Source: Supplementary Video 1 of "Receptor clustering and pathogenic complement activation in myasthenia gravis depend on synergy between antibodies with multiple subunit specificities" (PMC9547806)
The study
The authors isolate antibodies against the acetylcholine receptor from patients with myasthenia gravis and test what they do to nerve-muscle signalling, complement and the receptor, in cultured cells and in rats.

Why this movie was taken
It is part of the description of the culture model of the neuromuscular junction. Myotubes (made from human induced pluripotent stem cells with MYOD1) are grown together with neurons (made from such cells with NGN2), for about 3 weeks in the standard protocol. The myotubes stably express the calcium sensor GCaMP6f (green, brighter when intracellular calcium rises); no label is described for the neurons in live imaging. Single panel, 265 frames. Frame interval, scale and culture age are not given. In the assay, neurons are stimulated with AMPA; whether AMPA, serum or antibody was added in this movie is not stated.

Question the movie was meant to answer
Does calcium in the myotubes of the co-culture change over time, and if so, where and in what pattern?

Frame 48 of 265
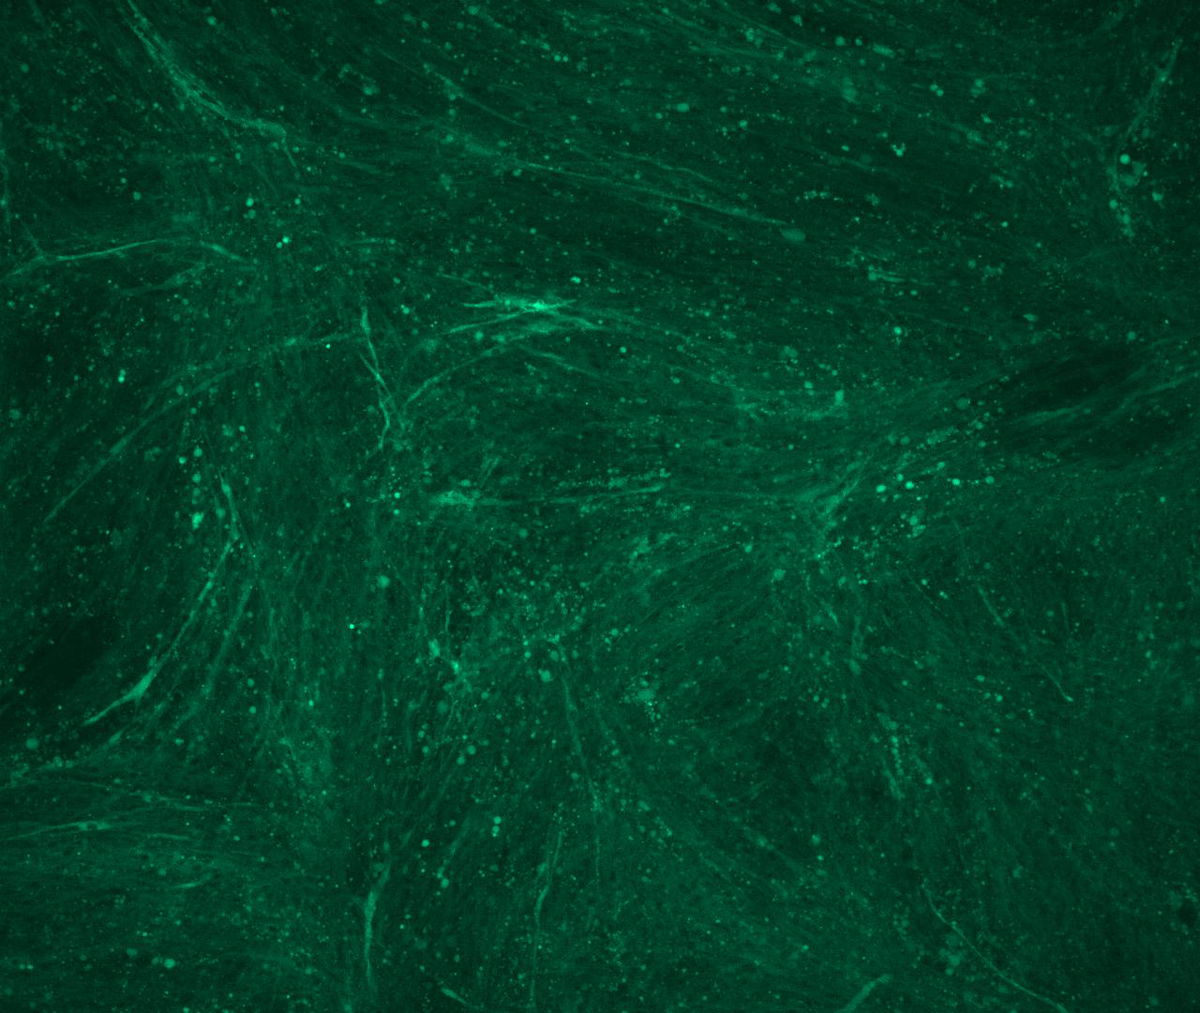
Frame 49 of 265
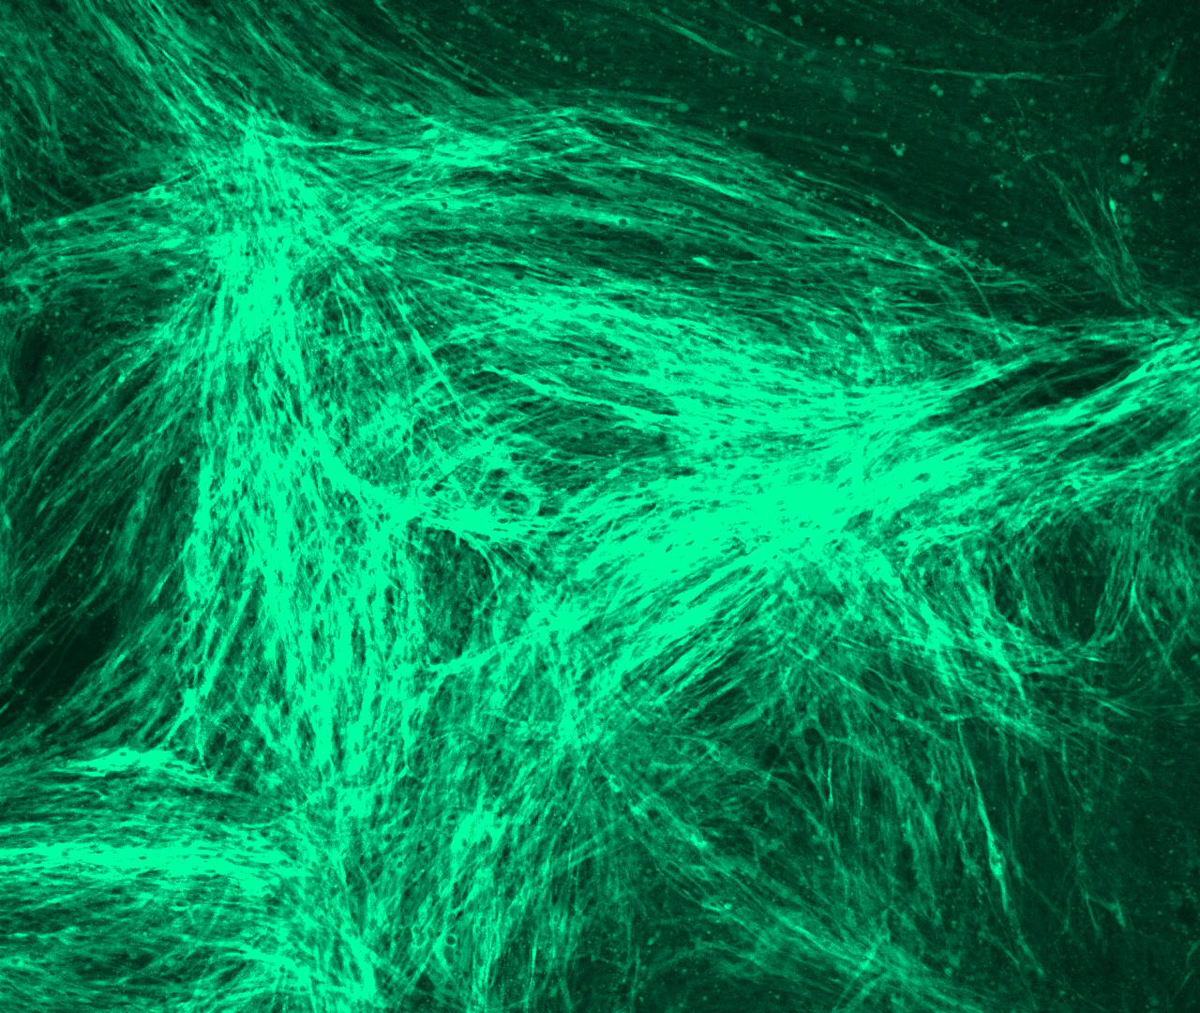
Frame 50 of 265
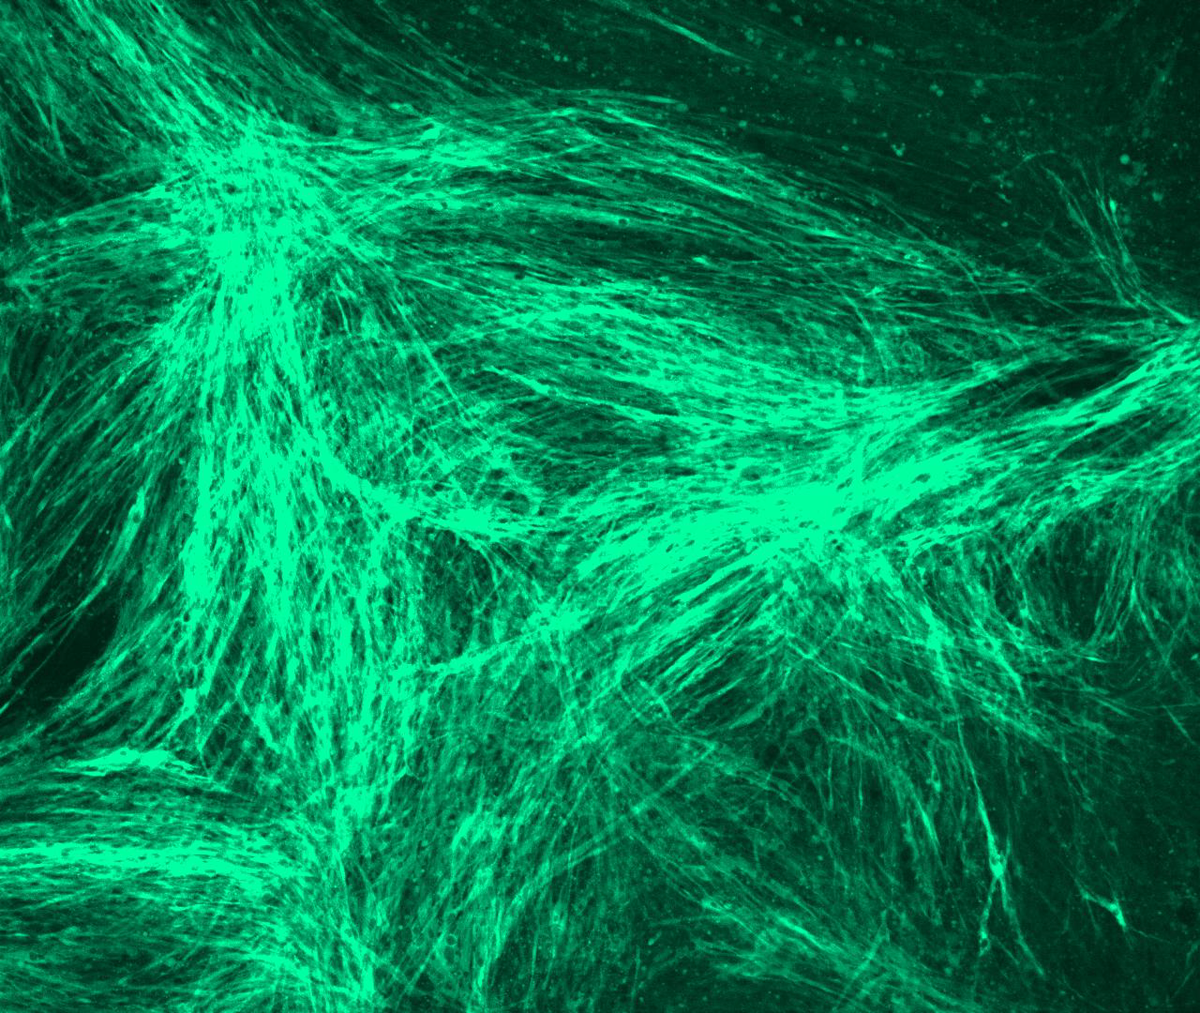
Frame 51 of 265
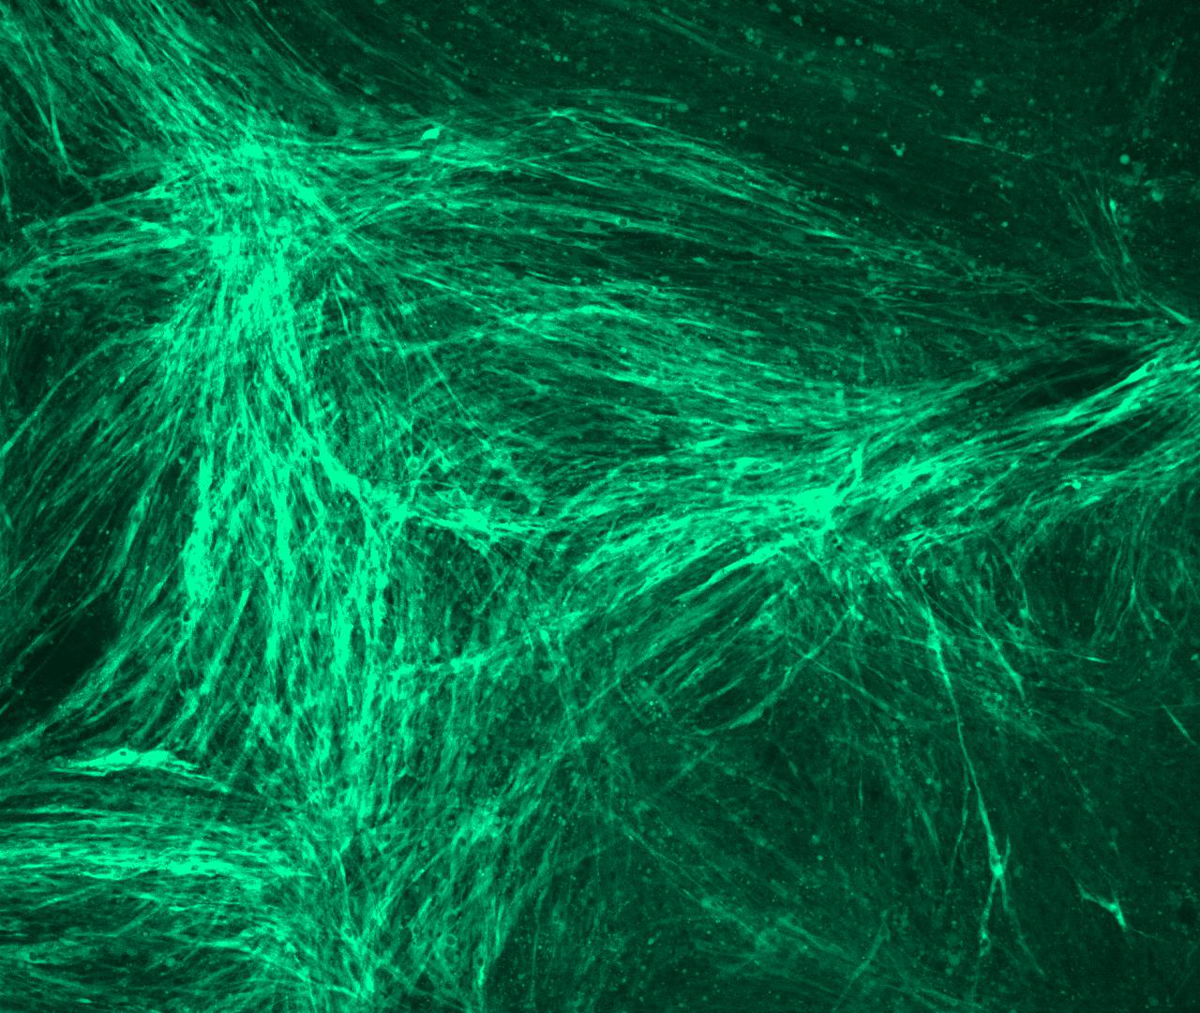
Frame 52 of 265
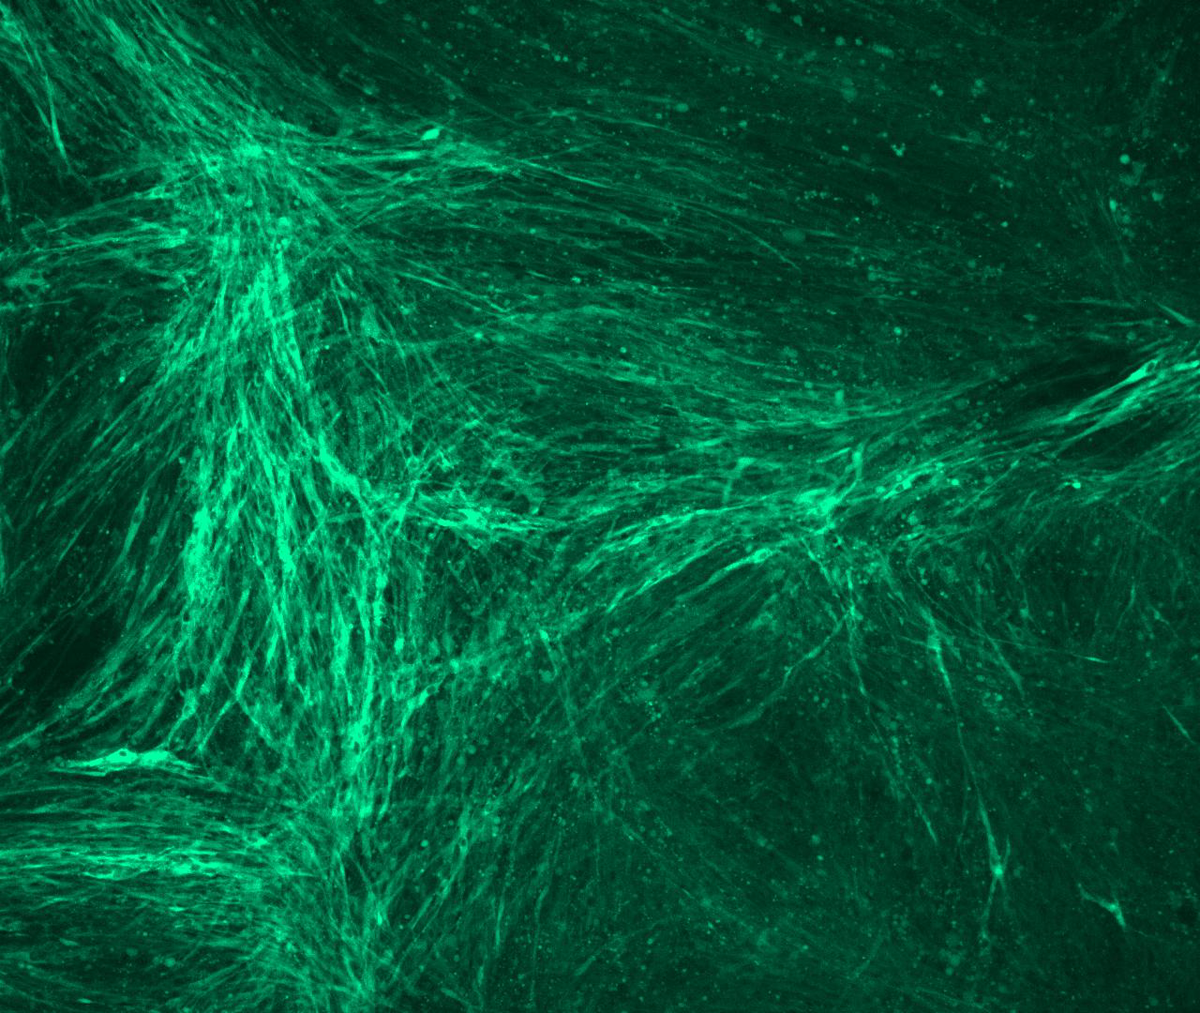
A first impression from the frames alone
The arch group lights one frame before three synchronous releases and may be an initiation site. Seen: closely matching arch fibres are up at 48, one frame before the culture-wide release at 49, and again at 163, one frame before the knot peaks at 164. An overlapping branched set on the same stretch is up at 195, one frame before the knot fires at 196, and its signal then extends toward the knot. Counterexamples: the arch is dark at 137 before the knot event at 138, and it lights alone at 224. At 48 the lower-left bundle was also faintly rising, and at 163 the bundle toward the margin was already up, so the arch is not the only early site. Inference: the arch could be an ignition point that sometimes recruits its neighbours, or an early target of the same axon. With so few pairs, coincidence remains possible. The notes judged knot events to have no reliable forerunner in general firing and did not test this one site.

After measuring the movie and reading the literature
Arch muscle fibres rarely precede group flashes
One small group of cultured muscle fibres lit just before two of eleven local group flashes and one culture-wide flash, which is too few, and too inconsistent in order, to call it a starting point, although a loose link between the two neighbouring groups remains possible.

The tests that could show that the arch starts these flashes cannot be run on this movie: they need faster imaging, local stimulation or ablation, labelled neurons and other cultures. What can be tested is timing, in one movie, and it does not support a starting point.

Muscle fibres in this culture flash singly or in local groups, and once almost all together. The reader noticed crossing fibres on the central arch that were bright one frame before three larger flashes. These signals are real. Over the whole movie, however, the arch core leads two of eleven ordinary knot peaks, and only one of eleven if onsets are counted, because at 163 the knot was already rising. The arch also fires alone at 224, four frames before a knot event at 96 and two frames after one at 254. The signal that appears to spread from arch to knot at 196 lies in a fibre that fires with the knot at 138, when the arch is dark, and is silent at 224, when the arch is bright. It behaves as part of the knot.

Chance is harder to judge, and the tests disagree. Two one-frame leads are uncommon for this site alone (p = 0.011), and onsets fall within two frames of each other more than expected (p = 0.023), but exact one-frame onset leads do not (p = 0.22). The site was chosen after viewing. Among 514 fibre groups, some group matches its correlation in 83% of shifted data sets. Against simple coincidence, sparsely firing groups that lead at least twice are more numerous than expected (nine against 3.7 for ten knot events, p = 0.043), and six of the nine overlap the arch. Arch activity is raised in the frame before the seven largest knot events and in the same frame; corrected for searching the field, the first has p of 0.08 to 0.17, and for all ten events 0.64 to 0.94. A loose coupling with variable order therefore stays open. Its cause, including shared innervation, is untested.

The culture-wide event should be set aside. The authors say that AMPA makes all myotubes flash together, and Fig. 1c puts AMPA at time 50, though on a plate reader. That frame 49 is the AMPA response is my inference. In any case the lower-left bundle was rising at 48 too, and the arch had begun at 47.

The other movie shows HEK cells and cannot test this. The passages I read of the paper do not examine firing order. Burst initiation zones are known in cortical cultures. I judge coincidence about 55% likely, loose coupling 35%, and ignition of the knot 5%.

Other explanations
1. Shared neuronal drive, or other loose coupling, to arch and knot with variable order; about 35%. For: raised arch activity both in the same frame (z = 3.8) and one frame before (z = 3.3) the 7 largest knot events; excess of leading groups located at the arch. Against: different arch fibres take part in different events (83, 163, 195 and 251), order reverses at 252/254, search-wide p 0.08 or more. Neurons are unlabelled: mechanism untested.
2. Arch as ignition site of the knot; about 5%. For: 163/164 and 195/196. Against: 9 of 11 knot peaks without a core lead, lone firing at 224, knot already rising at 163.
3. Arch as ignition site of the culture-wide event; about 2%. Against: one event, lower-left rising in the same frame, probable AMPA addition.
4. Imaging artefact behind the arch signals; about 3%. Against: fibre-shaped, reproducible masks and no repeated frames.

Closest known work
Nearest: PMC9547806 (source, opened at passages): same movie; reports spontaneous single-myotube peaks and the AMPA-evoked common flash. Left as new: only a possible, unproven loose coupling between two neighbouring fibre groups.
PMC4672046 (opened at passages): human stem-cell myotubes with neurons; spontaneous action potentials and contractions, evoked calcium; no group order in the passages read.
PMC12817423 (opened at passages): human motor neurons with GCaMP6 muscle and myasthenia sera; glutamate-evoked, antagonist-blocked; no spontaneous lead-lag map in the passages read.
PMC11222430 (opened at passages): acetylcholine-evoked calcium in human stem-cell myotubes; no firing order in the passages read.
PMC13433133 (opened at passages): burst initiation zones in cortical cultures on electrode arrays; same kind of hypothesis, but neurons, many bursts, fast recording.
PMC6554329 (only an abstract passage returned), PMC3704913 and PMC3704672 (search openings only): burst initiation and leader neurons.

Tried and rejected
Peak and onset shift tests: disagree, p = 0.011 against 0.22 at lag +1. Tile ranking: arch tiles high (0.30-0.39), but the top tiles (0.49, 0.43) border the knot. Raw detection screen: p = 0.34, but counts overlapping detections; the best mask (peaks before 84, 164, 196, 252; search-wide p = 0.06) mixes fibres. Merged screen: excess found and traced to the arch, which goes against pure coincidence; it rests on overlapping groups sharing events 164 and 196. Box test: borderline for the 7 largest events, ordinary for all 10; choosing the largest was itself post hoc. Detections up at both 163 and 195: 16 against 0.85, p = 0.012, though 23% of same-gap pairs have at least one. Wave from arch to knot: rejected, the bridge fires at 138 without the arch.

